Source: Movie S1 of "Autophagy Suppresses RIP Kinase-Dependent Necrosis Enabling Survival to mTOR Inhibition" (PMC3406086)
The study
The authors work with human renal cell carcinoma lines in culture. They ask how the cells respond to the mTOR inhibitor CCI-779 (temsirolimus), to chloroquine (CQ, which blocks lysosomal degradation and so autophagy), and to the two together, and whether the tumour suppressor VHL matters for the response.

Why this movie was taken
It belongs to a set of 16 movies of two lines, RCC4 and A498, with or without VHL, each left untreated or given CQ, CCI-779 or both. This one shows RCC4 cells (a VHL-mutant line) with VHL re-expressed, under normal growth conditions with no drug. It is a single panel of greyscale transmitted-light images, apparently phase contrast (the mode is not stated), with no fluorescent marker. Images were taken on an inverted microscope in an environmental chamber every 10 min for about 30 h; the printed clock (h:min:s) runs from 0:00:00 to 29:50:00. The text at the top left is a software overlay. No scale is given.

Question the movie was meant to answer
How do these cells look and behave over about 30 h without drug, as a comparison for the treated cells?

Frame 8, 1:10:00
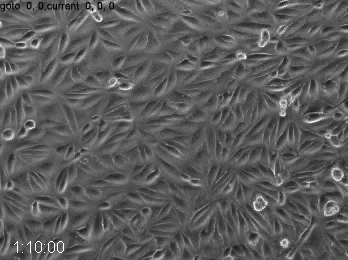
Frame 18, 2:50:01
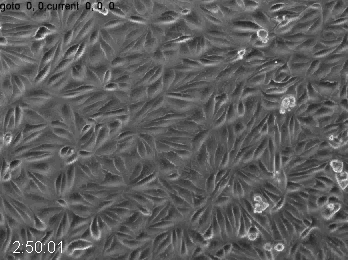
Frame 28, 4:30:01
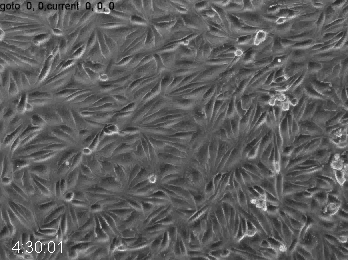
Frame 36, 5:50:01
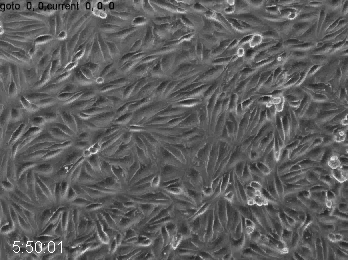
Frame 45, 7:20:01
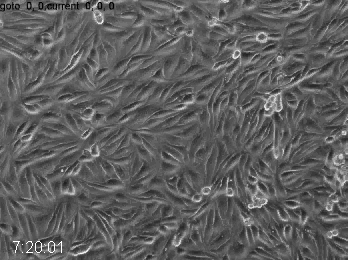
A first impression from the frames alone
Most cells divide as attached spindles, without full mitotic rounding. Frames show elongated cells thickening, gaining a bright cleft within one 10-min step, and leaving two low halves in line with the parent axis. About thirty such sequences were noted, against one clear fully rounded division. Animal cells usually round for mitosis, and elongated division is better known under 3D confinement, so its dominance on a flat substrate is unexpected. Strong adhesion, lateral crowding or weak cortical contraction are inferred causes. It also means that counting refractile round cells would miss most divisions in the drug-treated companion movies.

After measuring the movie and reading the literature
Kidney cancer cells often divide while still elongated
In one film of untreated kidney cancer cells carrying restored VHL, 20 to 26 of 33 division-like events began from a thickened but still elongated cell, whereas the same line without VHL and a second kidney cancer line mostly rounded up first at the same frame interval.

Most animal cells in culture shorten into a sphere before dividing. The first reader thought that these untreated RCC4 cells with VHL restored mostly do not. The pixels bear this out, with one refinement.

I searched the drift-corrected movie for brief rises in local contrast, a search that should favour bright rounded cells, and read about 125 of the strongest hits. Thirty-three sequences looked like division. Typically a spindle-shaped cell thickens, gains a bright cleft within one 10-minute step, and leaves two halves in line. One of 33 made a closed round ring. In the last frame before the cleft, 20 of 33 had an aspect ratio of at least 1.8 by one outline method and 26 of 33 by another. Contrast climbs over three to four frames to 1.7 times baseline, so rounding is incomplete rather than absent.

The companion movies add weight. At the same interval, RCC4 without VHL gives mostly bright rings or short ovals (28 scored, about 3-5 elongated), and A498 with VHL gives 21 rings in 22. So the interval captures rounding when it happens, and low contrast does not hide it, since A498 has the lowest contrast. Among equally strong detector hits, 11 of 19 are elongated here against 9 of 28 in RCC4 without VHL, most of the nine being failed outlines on round cells. A rough density count is similar in the two RCC4 movies, so crowding alone is a weak explanation.

Some results went the other way. A first outline method, which missed most cells in the companion movies, showed no difference between the RCC4 movies (p = 0.19). Weaker hits in RCC4 without VHL include more elongated divisions. The drug-treated VHL-positive movies have too few divisions to repeat the finding.

The cause is untested. Restoring VHL changes integrins and fibronectin in other renal lines (PMC1919349), but A498 with VHL rounds, and there is one dish per condition with different optics. Without a chromosome marker or height measurement, single events could be misread.

The passages searched do not mention division shape, and Fig. S1B shows only stills. Elongated mitosis is known: more than 75% of HT1080 cells do it in 3D collagen, against 8% on flat dishes (PMC4872764). What remains new is its predominance in one flat culture: a new case of a known kind. Counting bright round cells would miss most divisions in this movie.

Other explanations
1) Brief full rounding missed between frames (about 10%): S5 and S9 cells round for 2-4 frames at the same interval, while S1 cells stay thickened and elongated for 3-4 frames. Not excluded for single cells.
2) Optics or focus (about 20% as a major contributor): S1 has one-sided shading and half the contrast of S5 (std 25 v 49). Against: S9 has still lower contrast (std 15) but clear rings, and S1 shows rings on debris, small round cells and its one rounded division. Height was not measured; a tall oval could look low.
3) Clefts are overlaps of neighbours (under 10% for the clear set, higher for weak cases): stereotyped one-step cleft and paired in-line halves argue against; no chromosome marker.
4) Crowding alone (about 15%): dark-minimum counts, a rough density proxy, are 361-413 in S1 and 402-459 in S5, which mostly rounds.
5) VHL restoration as the cause (about 20%): one dish; A498+VHL rounds, so it is not a general VHL effect; clone, day and optics are confounded.

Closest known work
PMC4872764 (opened), nearest: HT1080 and MDA-MB-231 in 3D collagen often stay elongated through mitosis (>75% of HT1080), and the long axis predicts the division axis; on 2D only 8% and <5%, with elongated defined as minimum AR >1.1. Same: elongated mitosis with in-line daughters. Differs: 3D or channel confinement; it calls the mode absent or rare on 2D. Left as new: its predominance in one flat-dish RCC4+VHL culture.
PMC1919349 (opened): VHL replacement in 786-O/A498 raises fibronectin deposition, lowers alpha5/beta1 integrin and changes morphology; passages read say nothing on mitotic shape.
PMC9106588 (abstract only): blocking kindlin degradation prevents adhesion disassembly and mitotic rounding; engineered.
PMC3763371 (abstract only): Ect2/RhoA drives rounding.
PMC7063569 (abstract only): oncogenic Ras enhances rounding.
In 8 searches no title or opening reports mitotic shape in RCC4 or with VHL restoration.

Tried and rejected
Dark-body threshold outlines leaked in S1 and missed the cell in most S5/S9 cases; a check gave S1 v S5 p = 0.19 and S1 v S9 p = 0.0003, and was set aside because the S5/S9 outlines were mostly off target. Watershed and radial-edge outlines gave the same ordering, each with visible failures. S2 and S3 were searched for a VHL+ repeat but are dominated by debris and dying cells. Searches for 2D elongated mitosis under contact guidance or strong adhesion found nothing closer.

